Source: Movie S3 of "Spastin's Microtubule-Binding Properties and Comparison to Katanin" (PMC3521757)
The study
The authors use purified proteins, with no cells, to study how two related AAA ATPases, human spastin and katanin, interact with microtubules, using fluorescence microscopy, co-sedimentation and electron microscopy.

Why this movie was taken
It is an activity assay of the GFP-tagged spastin construct (GFP-Δ227 HsSpastin, residues 227 to 616 with EGFP at the N-terminus) used in the study. In the general protocol, paclitaxel-stabilised microtubules made from pig brain tubulin are attached to an antibody-coated coverslip in a flow cell, and spastin with 1 mM ATP is added to start the assay. Single greyscale panel; the caption says it shows GFP-spastin in the green channel. It does not say whether the microtubules carry a dye of their own, and the spastin concentration for this movie is not given. Clock in min:sec, from 00:03 to 00:47, 195 frames (about 0.23 s apart, calculated from the clock). Field of view 80 µm; no scale bar.

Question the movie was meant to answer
What, if anything, happens to surface-attached microtubules over time in the presence of GFP-tagged spastin, and does the tagged protein behave like the untagged one?

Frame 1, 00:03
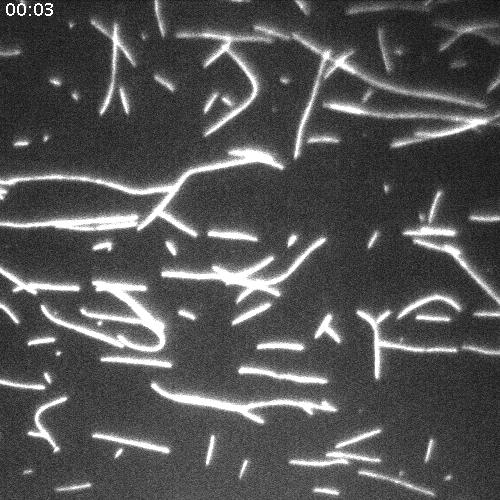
Purified human spastin is decorating paclitaxel-stabilised microtubules held on antibody-coated glass. The GFP construct lacks spastin's N-terminal hydrophobic and MIT regions but keeps the microtubule-binding and AAA ATPase domains. In other work, spastin acts as a ring-shaped hexamer that is thought to thread tubulin's C-terminal tail through its central pore and pull the subunit out of the wall [PMC9233703], which weakens the lattice until the microtubule breaks. Paclitaxel suppresses spontaneous disassembly, so new gaps or loss of filaments would point to the enzyme. The assay asks whether the GFP-tagged protein still does this work.

At 00:03 most of the lattice is in long, continuous filaments: about 25 are longer than 6 µm and hold nearly 90% of the traced length, although a similar number are short pieces under 3 µm. Signal runs along their whole length rather than at a few spots or only at the ends. If the signal is GFP alone, spastin has already bound all along the lattice. Brighter, thicker stretches are probably overlapping or bundled microtubules, which bring more binding sites together. One frame cannot separate early severing from shear during preparation, or narrow breaks from neighbouring filaments lying end to end. Because GFP marks the enzyme, later dimming alone could mean spastin release or bleaching; gaps opening in intact filaments, or pieces moving apart, would be stronger evidence of severing.

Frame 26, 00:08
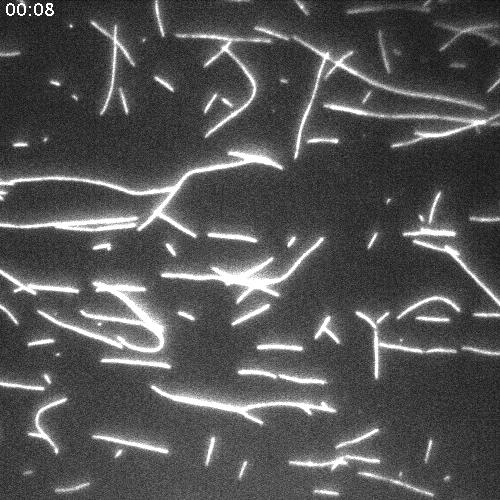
The GFP-spastin has begun to cut: at least two microtubules that looked continuous at 00:03 now carry narrow internal gaps, one mid-length in a well-isolated filament and one along the filament that branches from the Y-shaped group. A third notch is just starting below the fork of that group. The pieces on either side stay in line and their outer ends hardly recede. This fits severing within the lattice better than shortening from the ends, and the antibodies probably hold the fragments in place.

In the cluster near the lower edge, a short end piece swung out of line with the rest of its microtubule at about 00:05, as expected if the lattice gave way at one point and left that piece loosely tethered; an already separate fragment pivoting is also possible. Most filaments remain intact and well decorated, so binding along the lattice is far more widespread than breakage. Probably many tubulins must be extracted close together before a paclitaxel-stabilised wall fails. The thinner outlines are largely a focus effect: a long, unclipped filament near the upper right narrows yet keeps nearly all its total signal.

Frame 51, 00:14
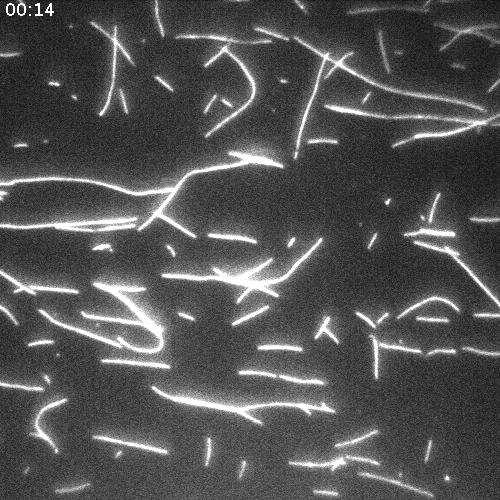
Spastin is still severing at scattered sites. The clearest new break is in the Y-shaped group, just below the fork: a notch only starting at 00:08 was a clear gap by about 00:10 and is now about 0.8 µm wide. The upper end of the stem looks slightly hooked, as if it has lost its support there. Crossing or branching points may be weak spots because they strain the lattice, but one break cannot show that.

Along the side branch of the same group, the earlier gap has widened modestly and the short piece beyond it has bent. Tubulin loss from the exposed ends or movement of the loosened piece could explain this. By contrast, the gap in the well-isolated filament has hardly grown, so a cut does not trigger rapid end-to-end collapse, probably because paclitaxel still holds the remaining lattice together.

The upper near-horizontal filament shows a different stage: one stretch has dimmed from about 70% of the brightness of its neighbouring lattice at 00:03 to about 40%, without a full break. Gradual loss of tubulin or of bound spastin there could do this, as could the stretch lifting off the glass. Several short fragments pivot or bend, consistent with few antibody attachments. Long filaments and thick bundles remain largely continuous and well decorated, so spastin binding still far exceeds visible breakage.

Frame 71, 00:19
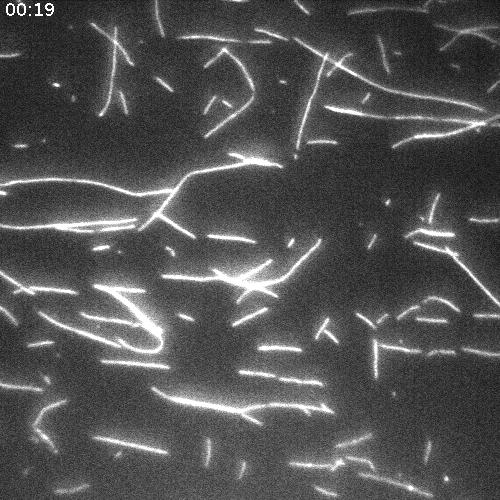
Spastin keeps opening new internal breaks, and now clearly in curved microtubules. The arched filament to the right of the Y-shaped group was continuous at 00:14; by about 00:17 it had a gap on its rising side, and the two new ends sit slightly out of line, as if stored bending relaxed. The long curved filament near the top has changed from a smooth bend to a sharper corner, probably because partial tubulin loss made a flexible hinge before any full break. Straighter lattice also fails: a tiny piece is cut off the lower tip of the long upright filament, and the dim stretch in the upper near-horizontal one has fallen to about a quarter of the brightness of the lattice beside it, leaving only a thread over roughly 1.5 µm. Curvature is therefore not required, though it may help.

In the Y-shaped group, the hooked tip of the stem has gone and the gap has widened to about 1.4 µm, by loss or detachment of that tip. The earlier gap in the isolated filament is only slightly wider, so damage still grows mainly through new cuts. Thick bundles persist. The general dimming over the last half second is a slip in focus, not spastin leaving every filament at once.

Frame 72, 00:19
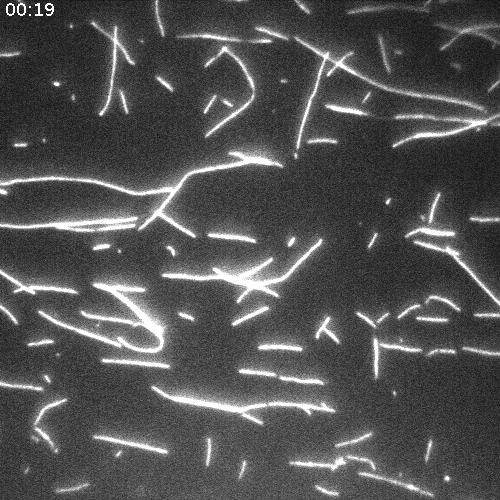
About a quarter of a second has passed, and spastin has left nearly all the lattice as it was: earlier breaks such as those in the arch and the Y-shaped group remain open, and bundles and short fragments keep their length. Almost every filament brightens at once because focus has been restored, so this is not a burst of spastin binding.

One long microtubule converging with others at the upper right does change. A stretch of about 4 µm, already dimmer in the previous frame, now shows only a faint trace between two bright segments still in line, while the segment beyond it brightens with the rest of the field. Losing 4 µm of wall in under half a second would need extraction along the whole stretch at once, so the stretch has more likely lifted off the glass after a break or weak point let it go; sudden loss of bound GFP-spastin is less likely. Only a lasting, fully dark gap would confirm severing.

The thinned stretch in the upper near-horizontal filament is unchanged relative to its neighbours, at about a quarter of their brightness. It is neither healed nor completely cut.

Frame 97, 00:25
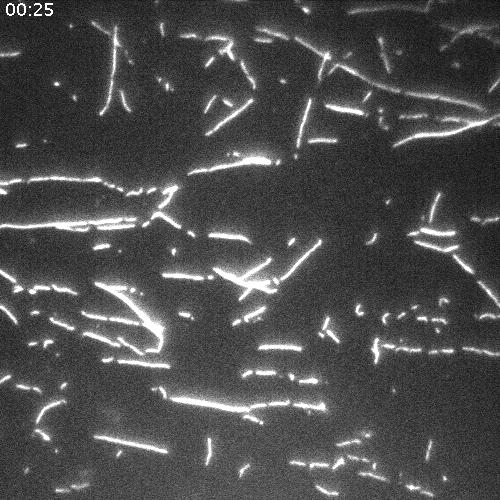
Spastin's severing has shifted from scattered cuts to widespread fragmentation, mostly after about 00:21; separate pieces rise from about 65 at 00:19 to 90. The long wavy microtubule leading to the central junction shows the first small gaps, then within about a second several along the same stretch, and is now partly a row of short in-line pieces. So many sites fail almost together, rather than one cut spreading. Probably spastin had been removing tubulin at many points, as electron microscopy of spastin-treated lattice has shown in other work [PMC13229199], and those weakened walls are now giving way. More enzyme binding could add to this, but unclipped filament did not brighten beforehand.

The thinned upper near-horizontal filament finally parts at about 00:20 and its ends draw about 3 µm apart. The bend of the curved filament near the top has broken up while its straight lower arm survives, again suggesting that strain helps. Around the Y-shaped group, pieces have become short and curled. The stretch that vanished at the upper right swung back by about 00:20 as a dim, kinked strand, so most of that loss was lifting, not extraction; it then broke, and only small displaced pieces remain.

Thick bundles keep long continuous cores, perhaps because intact neighbours span cuts, but a few apparently single filaments also survive. Surviving pieces remain bright, so GFP-spastin release or bleaching alone cannot explain the gaps.

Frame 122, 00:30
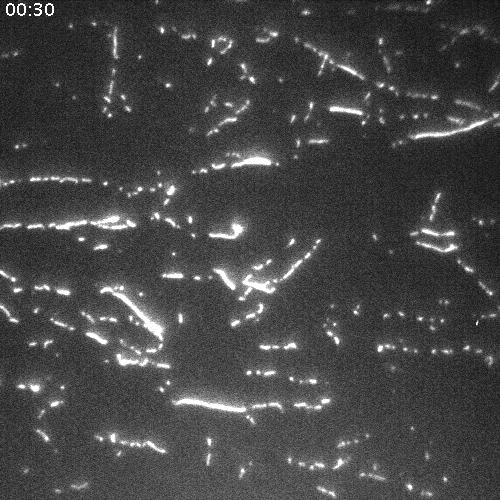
Spastin's fragmentation now reaches nearly every single microtubule, including the straight ones that had survived. The isolated straight filament near the lower edge, the long upright one at upper left and the straight diagonal one beneath the broken bend were largely intact until about 00:27. Within two to three seconds, each acquired several breaks. Strong curvature therefore may hasten failure but is not needed. Long survival followed by near-simultaneous breaks fits hidden tubulin loss building up along the walls, although rising local spastin could also contribute.

Bundles are yielding too, but later. The long left-hand bundle now has gaps across its width, and one arm of the central crossing has separated and swung away, while the thickest cores remain continuous. This fits neighbours bridging cuts until their own lattices fail.

Bright clumps drifting in the solution also stick to filaments. One crosses open space and lodges on a filament below the diagonal bundle at about 00:25, and the short filament above the central crossing carries one for about a second, loses it, then gains another in a single frame at about 00:29. Arrival this sudden fits landing aggregates, perhaps of released tubulin and spastin, and not a filament slowly curling up. Separate pieces rise from about 90 to 155 while traced length falls by about a quarter, so severing still outpaces their complete loss.

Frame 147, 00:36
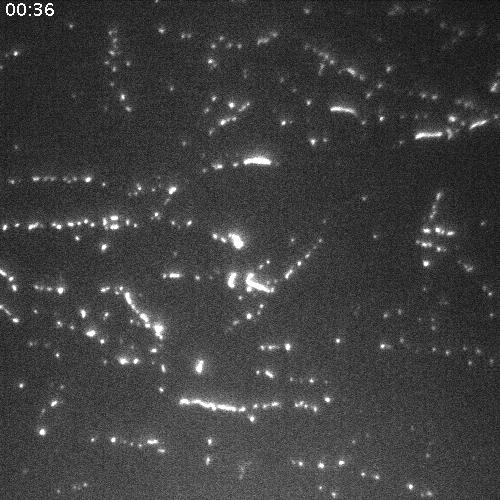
Spastin is now breaking the bundles as well as reducing single microtubules to remnants. The left-hand bundle has become a row of dots, and the long thick filament at the right edge has lost its middle, where a thinned piece swung loose, leaving two separated pieces. The diagonal bundle at left thins along its length, shows gaps by about 00:34, then bends. The thick bundle near the lower edge stays continuous until about 00:35 and is only now notched. This order supports neighbouring microtubules bridging one another's cuts until too few intact walls remain, although bundles may also slow spastin's access.

Among the single filaments, loss has caught up with severing: the number of separate pieces levels off near 190 from about 00:33 while the traced length keeps falling. Many pieces have dimmed to dots or vanished, including much of the upright one at upper left. Continued tubulin extraction and detachment from too few antibodies could both contribute. Dots that stay in line are probably antibody-held remnants.

The knot above the central crossing brightened in one step at about 00:32 and left in one step just before 00:36, exposing a few faint scraps of its arm; another clump then passes the same place. Clumps near the lower bundle also come and go within a frame or two. These are attached and drifting aggregates, probably, and their loss is not enzymatic disassembly.

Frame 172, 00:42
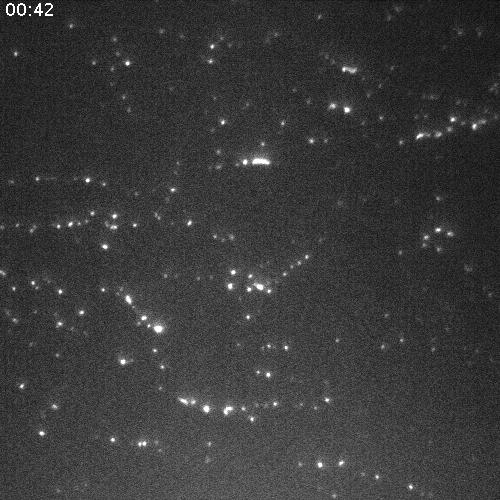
Spastin is finishing off the thickest bundles, and most microtubules are now scattered remnants. The lower bundle's core breaks through at about 00:37, one piece swings out of line at about 00:38, and it then becomes a row of short bits. The central crossing's core separates into spots at about 00:38. Two short thick stretches in the upper part of the field hold out longer: one splits around 00:40, the other at about 00:41. The thick piece above the central crossing survives best: a bit about 1 µm long is cut from its end at about 00:40, leaving about 3 µm. This range of timing fits the idea that extra neighbouring walls delay failure, though uneven spastin access could also contribute.

Loss now exceeds new cutting: traced length falls from about 275 to 110 µm and the number of pieces starts to drop, as many dots fade or vanish in place. Continued tubulin extraction probably does much of this, with GFP release or bleaching possibly adding to the dimming. Detachment also matters. A clump appears for a fraction of a second at the left-hand bundle and is gone, probably drifting debris. Remaining dots mostly hold position, consistent with antibody attachment.

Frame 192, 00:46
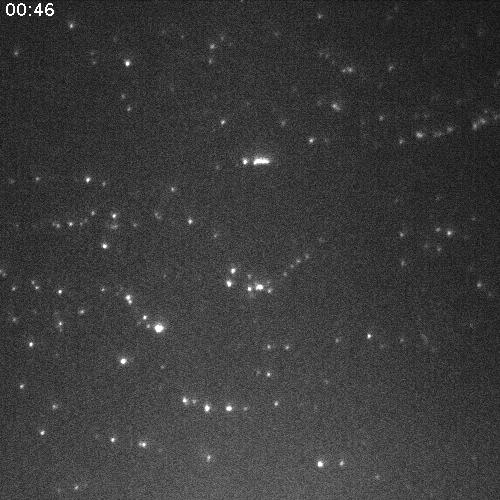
Spastin has little continuous lattice left to cut, so this interval is mostly the clearing of remnants. In the lower bundle, a hooked piece becomes a compact dot by about 00:43, and the outlying dots at its right-hand end disappear by about 00:44. A short thick stretch at the upper right shrinks to a few dots.

Two kinds of loss seem to be at work. The dots along the arm of the central crossing dim gradually in line, most of them to between about 45 and 75% of their brightness at 00:42, as expected if tubulin is still being extracted from antibody-held pieces, though GFP release or bleaching could look the same. The single dot below the crossing vanishes within about a second, which fits detachment better. A clump passes beside the diagonal bundle's remains, and a few new dots appear, probably drifting fragments that land.

Dots elsewhere fade by very different amounts: the median falls to about 60%, while some hardly change and others are lost. Uniform bleaching therefore cannot explain all the dimming. The main part of the thick piece above the crossing shortens only from about 3.0 to 2.6 µm, although its brightest part is clipped and cannot report slow dimming. GFP-tagged spastin evidently retains severing activity; comparing its rate with untagged spastin needs a matched assay.

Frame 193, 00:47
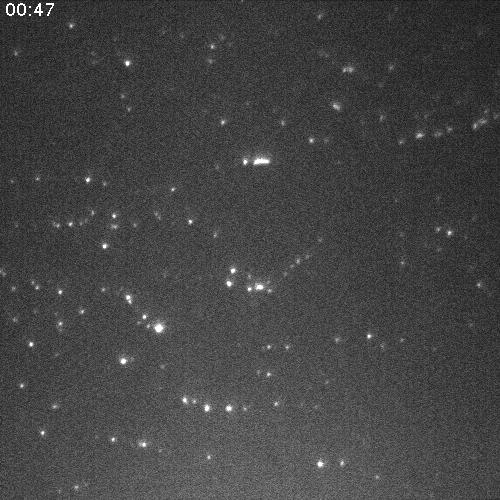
The system is close to its endpoint: spastin has almost no continuous lattice left, and over this quarter of a second the remnants neither move nor shrink measurably. The whole background brightens evenly at this point, so it says nothing about the microtubules and only makes the faintest dots harder to judge.

The few losses are at the right, and they are visitors. One bright dot there dims by more than half without shifting, but it had arrived less than a second earlier, so it was probably a drifting fragment or aggregate that touched the glass and is leaving again, not an antibody-held scrap losing tubulin. A fainter neighbour was present for a single frame only.

The thick piece above the central crossing and the brightest spots, including the large one at the end of the diagonal bundle's remains, look unchanged. The thick piece is a remnant of a bundle present from the start; some bright spots may be protein aggregates that spastin clears poorly. Overall, GFP-spastin took these paclitaxel-stabilised microtubules from long filaments to scattered dots in about 45 seconds, so the tag does not abolish severing. Without a no-ATP or no-enzyme control here, dependence on spastin's ATPase is inferred from other work.

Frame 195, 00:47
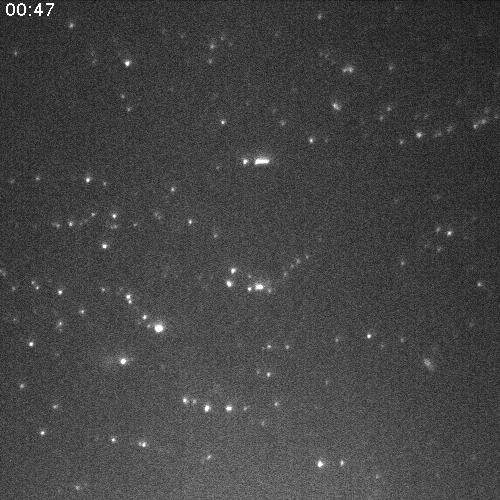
Spastin makes no measurable further cut in this last half second: the antibody-held remnants, including the rows left by the central crossing and the lower bundle, keep their positions, and the thick piece above the crossing keeps its length. The dots on the crossing's arm vary slightly in brightness in both directions, within what noise would give, so no further tubulin loss can be claimed there.

What moves is unattached material. A bright clump sits beside an isolated remnant below the diagonal bundle's remains, then is gone about a quarter of a second later, leaving only a faint haze nearby, while a blurred body appears at the lower right. Both are probably protein aggregates or released microtubule pieces drifting through the focal plane. Because the neighbouring remnant stays put throughout, the clump was a passing visitor and not a swelling or dissolving fragment. This supports the earlier reading that brief clumps are drifting debris, and shows that sudden disappearance alone does not demonstrate enzymatic disassembly.

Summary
Purified GFP-spastin binds along paclitaxel-stabilised microtubules and breaks them internally. In other work, its hexamer uses ATP to pull tubulin out by the tail, leaving damage too small for light microscopy that can grow into a cut [PMC13229199]; this movie shows only the outcome. At 00:03 most of the lattice is in long filaments decorated along their length. From 00:08 to 00:19 scattered gaps open, while the outer ends barely recede and most lattice remains continuous. After about 00:21 fragmentation becomes widespread: separate pieces rise from about 65 at 00:19 to 155 at 00:30, when nearly every single microtubule, straight or curved, is broken. This lag probably reflects accumulating tubulin loss, although slow spastin assembly is possible. Bundles follow: the left-hand ones break up by 00:36 and the lower one from about 00:37, perhaps because neighbouring walls bridge cuts. Pieces level off near 190 from about 00:33, then decline as remnants are lost, and traced length falls from about 700 µm to 275 at 00:36 and 70 at the end. Loss probably combines continued tubulin extraction, detachment, GFP release and bleaching. Bright clumps that land, leave or drift past are probably aggregates. At 00:47 scattered remnants and one thick piece above the central crossing remain.

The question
In the presence of GFP-spastin, surface-attached microtubules are severed along their length and reduced to scattered remnants within about 45 seconds. The movie shows this clearly: filaments continuous at 00:03 carry internal gaps by 00:19, are rows of pieces at 00:30 and are mostly dots by 00:42. Gaps between bright, in-line pieces cannot be explained by uniform bleaching or spastin release.

Whether the tagged protein behaves like the untagged one is only partly answered. The tag does not abolish severing, but no untagged spastin is shown and the concentration is unknown, so rates cannot be compared. No-enzyme and no-ATP controls are also absent, leaving ATP dependence inferred from other work. The nearest comparison, the same study's movie of 5 nM unlabelled katanin, shows dye-labelled microtubules mostly shortening over 46 minutes, with about half the traced length left. Collapse in 45 seconds is therefore not what such filaments do in every assay, but enzyme, dose and label all differ.

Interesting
Breakage accelerates after about 00:21. Damage may build up invisibly until walls fail, or spastin may assemble cooperatively. Unclipped filament shows no rise in signal beforehand, so a build-up of bound GFP-spastin is not supported, but bright filaments are saturated. One stretch of the upper near-horizontal filament dims steadily from about 70% to 25% of its neighbours' brightness before parting at about 00:20, which could be gradual lattice loss or lifting off the glass. The acceleration is clear, its cause uncertain. Separately labelled tubulin and GFP-spastin, imaged over a concentration series, could separate bound enzyme from lattice loss; electron microscopy during the lag could reveal holes.

Bundles outlast most single microtubules. The thick piece above the crossing shortens from about 7 µm at 00:30 to 4.7 µm at 00:36, loses a 1 µm bit from its end at about 00:40, then goes only from 3.0 to 2.6 µm by 00:46. Bundling may delay severing by bridging cuts or limiting access. I am fairly confident of the delay, not of its cause. Bundles of known microtubule number, plus longer imaging, would test it.

Remnants persist as rows of dots, notably along the crossing's arm, roughly 1.5 µm apart at 00:42. Antibody contacts may hold or shield tubulin there, or resistant lattice may survive. This is tentative. Varying antibody density and labelling the antibodies would show whether dots coincide with attachments.

